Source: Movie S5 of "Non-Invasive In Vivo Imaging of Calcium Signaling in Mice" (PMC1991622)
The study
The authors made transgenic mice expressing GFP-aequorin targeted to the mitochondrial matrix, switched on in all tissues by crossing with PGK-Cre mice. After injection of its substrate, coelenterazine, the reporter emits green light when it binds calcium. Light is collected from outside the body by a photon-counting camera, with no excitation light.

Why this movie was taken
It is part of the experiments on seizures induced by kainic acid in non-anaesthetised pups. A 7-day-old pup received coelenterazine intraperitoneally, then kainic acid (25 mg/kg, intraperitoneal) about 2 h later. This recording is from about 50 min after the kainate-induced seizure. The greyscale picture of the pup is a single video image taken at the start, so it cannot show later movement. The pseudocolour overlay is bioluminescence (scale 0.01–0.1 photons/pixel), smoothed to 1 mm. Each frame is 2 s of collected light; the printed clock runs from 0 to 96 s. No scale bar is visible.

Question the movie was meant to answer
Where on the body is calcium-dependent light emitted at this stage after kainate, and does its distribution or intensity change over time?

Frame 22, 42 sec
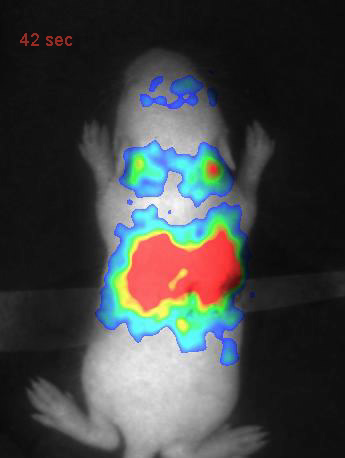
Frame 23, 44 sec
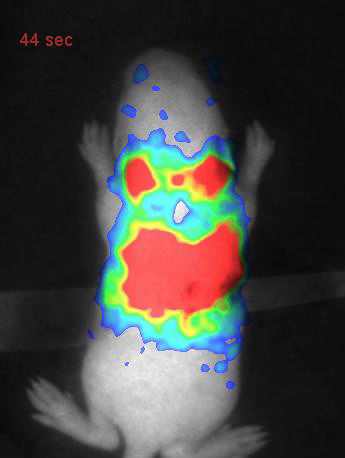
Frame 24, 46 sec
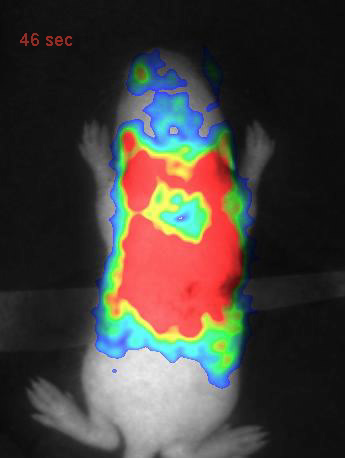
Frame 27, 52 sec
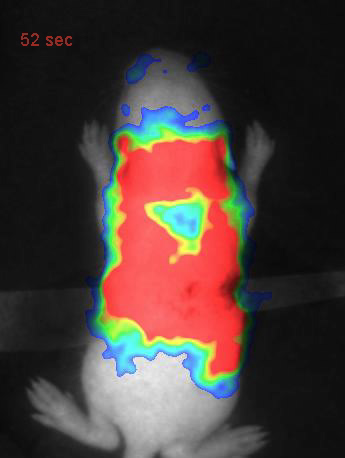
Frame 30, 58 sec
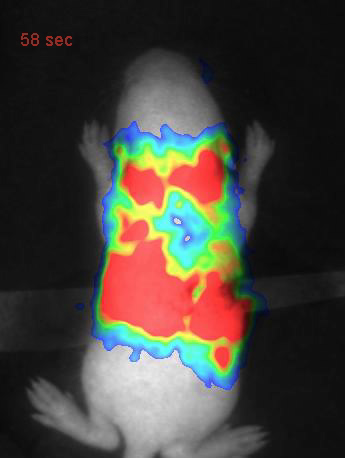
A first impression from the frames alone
Near-maximal axial activity with almost silent limbs. From 46 to 56 s neck and trunk saturate, yet hindlimbs and rump stay dark and forelimbs show only faint light. The study's seizure recording lit limbs strongly, so an axial-only event 50 min later is a different motor state. Established knowledge: medial descending pathways (reticulospinal, vestibulospinal) preferentially drive axial muscle, whereas sleep twitches in pups commonly move limbs. Inference: tonic axial drive, a postural or arousal behaviour, or limb reporter or substrate spent in the earlier seizure. The last option would make limb silence a record of past activity.

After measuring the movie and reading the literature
Post-seizure calcium wave leaves rump and feet dark
In one event in one mouse pup, about 50 minutes after a kainate seizure, calcium-dependent light spread over head, neck and trunk while the rump and feet stayed below the display limit, but another movie shows a pup moving its limbs with no light on them, so dark limbs do not show resting limbs.

The test that would settle this, limb EMG or video during the event, was not recorded, so why the hindquarters are dark remains untested. What can be said concerns one event in one pup.

About 50 min after kainate, light spreads over neck, chest and abdomen while rump and feet stay undrawn. In frames 24-30 neck and abdomen regions reach 98-100% lit, against 2% for mid-rump and none for the hind feet. But the border runs across the body. Midline rump is as dark as the hindlimbs, while the shoulder contour (84-98%) and right hip (80%) are lit. It is a head-to-tail limit, not an axial/limb one. 'Near-maximal' reflects a 0.1 display ceiling; on the 0.5 scale of Fig. 7D much of neck and thorax is mid-range.

The head leads at 40 s, neck follows at 44 s and flanks at 46 s; the last two are only one frame apart. Fig. 6C-D shows a head, neck, trunk and pelvic succession in a newborn without kainate, with limb extremities unlit. An ordinary sustained response is therefore the best reading, by resemblance. It is imperfect: the newborn's wave reached the pelvic region and was more staggered.

Does limb darkness mean limb silence? In Movie S3 the limbs moved in 88 of 91 lit frames and carried light in none. In S2 they moved in 4 of 4 and carried light in 1. A looser mask had given 1.0% and 4.8% of light on limbs, mostly light at the body edge. These are two short recordings of newborns with brief exposures, so they show the inference to be unsafe; they do not show that limbs moved here.

One contrast favours the first reader. During the seizure (S4) the hind band reached ceiling in 16 of 51 frames and the trunk in 13, so P7 hindquarters can emit and the later distribution is different. Motor depression, depleted reporter, or threshold could contribute. Adult hindlimb responses held steady over about 100 tetani, which speaks against easy depletion but in another age and route. The medial-pathway argument is weak, because newborn reticulospinal and vestibulospinal systems can reach both axial and limb motoneurons.

The source paper plots the event and calls it a wave across the entire animal, n=5, without noting the lower border. No searched paper reports it. It is an already plotted event with one uncommented feature, of modest interest until video, EMG and hindlimb stimulation are added.

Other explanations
1. True hindquarter silence in a distinct motor state, including tonic posture or respiratory effort (about 20%). For: in S4 the hind row band reaches ceiling in 16 of 51 frames against trunk 13 of 51, so the relative distribution differs from S5. Against: lit shoulder contour and right hip and dark axial rump do not fit an axial/limb split; no movement, breathing or EMG record.
2. Hindquarter reporter spent, or substrate delivered mostly to the trunk (about 20%). For: hindquarters very active earlier (S4), i.p. delivery. Against: adult hindlimb responses essentially constant over about 100 tetani in up to 1 h after i.v. substrate (Fig. 3C; text), and light for up to 10 h in pups. Different age, route and no seizure, so not excluded.
3. Display threshold and posture alone (about 5%). S4 (30 s frames, 0.3 mm pixels) and S5 (2 s frames, 1 mm smoothing, cut at 0.01) cannot be compared in absolute rate. The hind-to-trunk ratio survives a scale change, so threshold alone is unlikely.
4. Adrenal or visceral source: the authors suggest adrenal activity for the paired lower-dorsal spikes of Fig. 7C. It cannot explain neck and thorax light.

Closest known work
PMC1991622 (source, opened): nearest. Same event in Fig. 7D, same kind of response in Fig. 6C-D. Left as new: only the uncommented lower border (rump and feet undrawn), seen in 1 event.
PMC5811543 (opened at passages): neonatal mouse axial and hindlimb motoneurons in isolated brainstem-cord; says reticulospinal and lateral vestibulospinal systems can control both groups in newborns, which weakens 'medial pathway, so axial only'. No kainate wave.
PMC3092744 (opened at passages): red aequorins, inoculated HeLa cells imaged in anaesthetised mice; no whole-body wave in the passages read.
PMC6862566 (not opened, abstract opening only): mitoGFP-aequorin and trunk contractions in zebrafish embryos; different animal, no seizure.
PMC9490431 (not opened, abstract opening only): tonic respiratory-muscle contraction with seizure apnoea in mice; no calcium light.
No paper found in 8 searches reports limb-sparing calcium waves after kainate.

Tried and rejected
Duplicate frames: none. A block at the tape: light crosses it. Strict axial/limb border: rejected by dark midline rump and lit shoulder contour and right hip. Absolute rate comparison of S4 and S5: abandoned, pixel units not comparable. First limb mask: replaced, because it counted body-edge light as limb; both results are reported. Smooth neck-to-flank travel: not well resolved (44 s against 46 s). Positive control for seeing light there: S4 fore and hind bands reach ceiling in 17 and 16 of 51 frames; fixed row bands and a moving animal, so not named muscles. Searches on kainate pups, coelenterazine distribution, gasping, twitches and trunk waves gave no direct match.

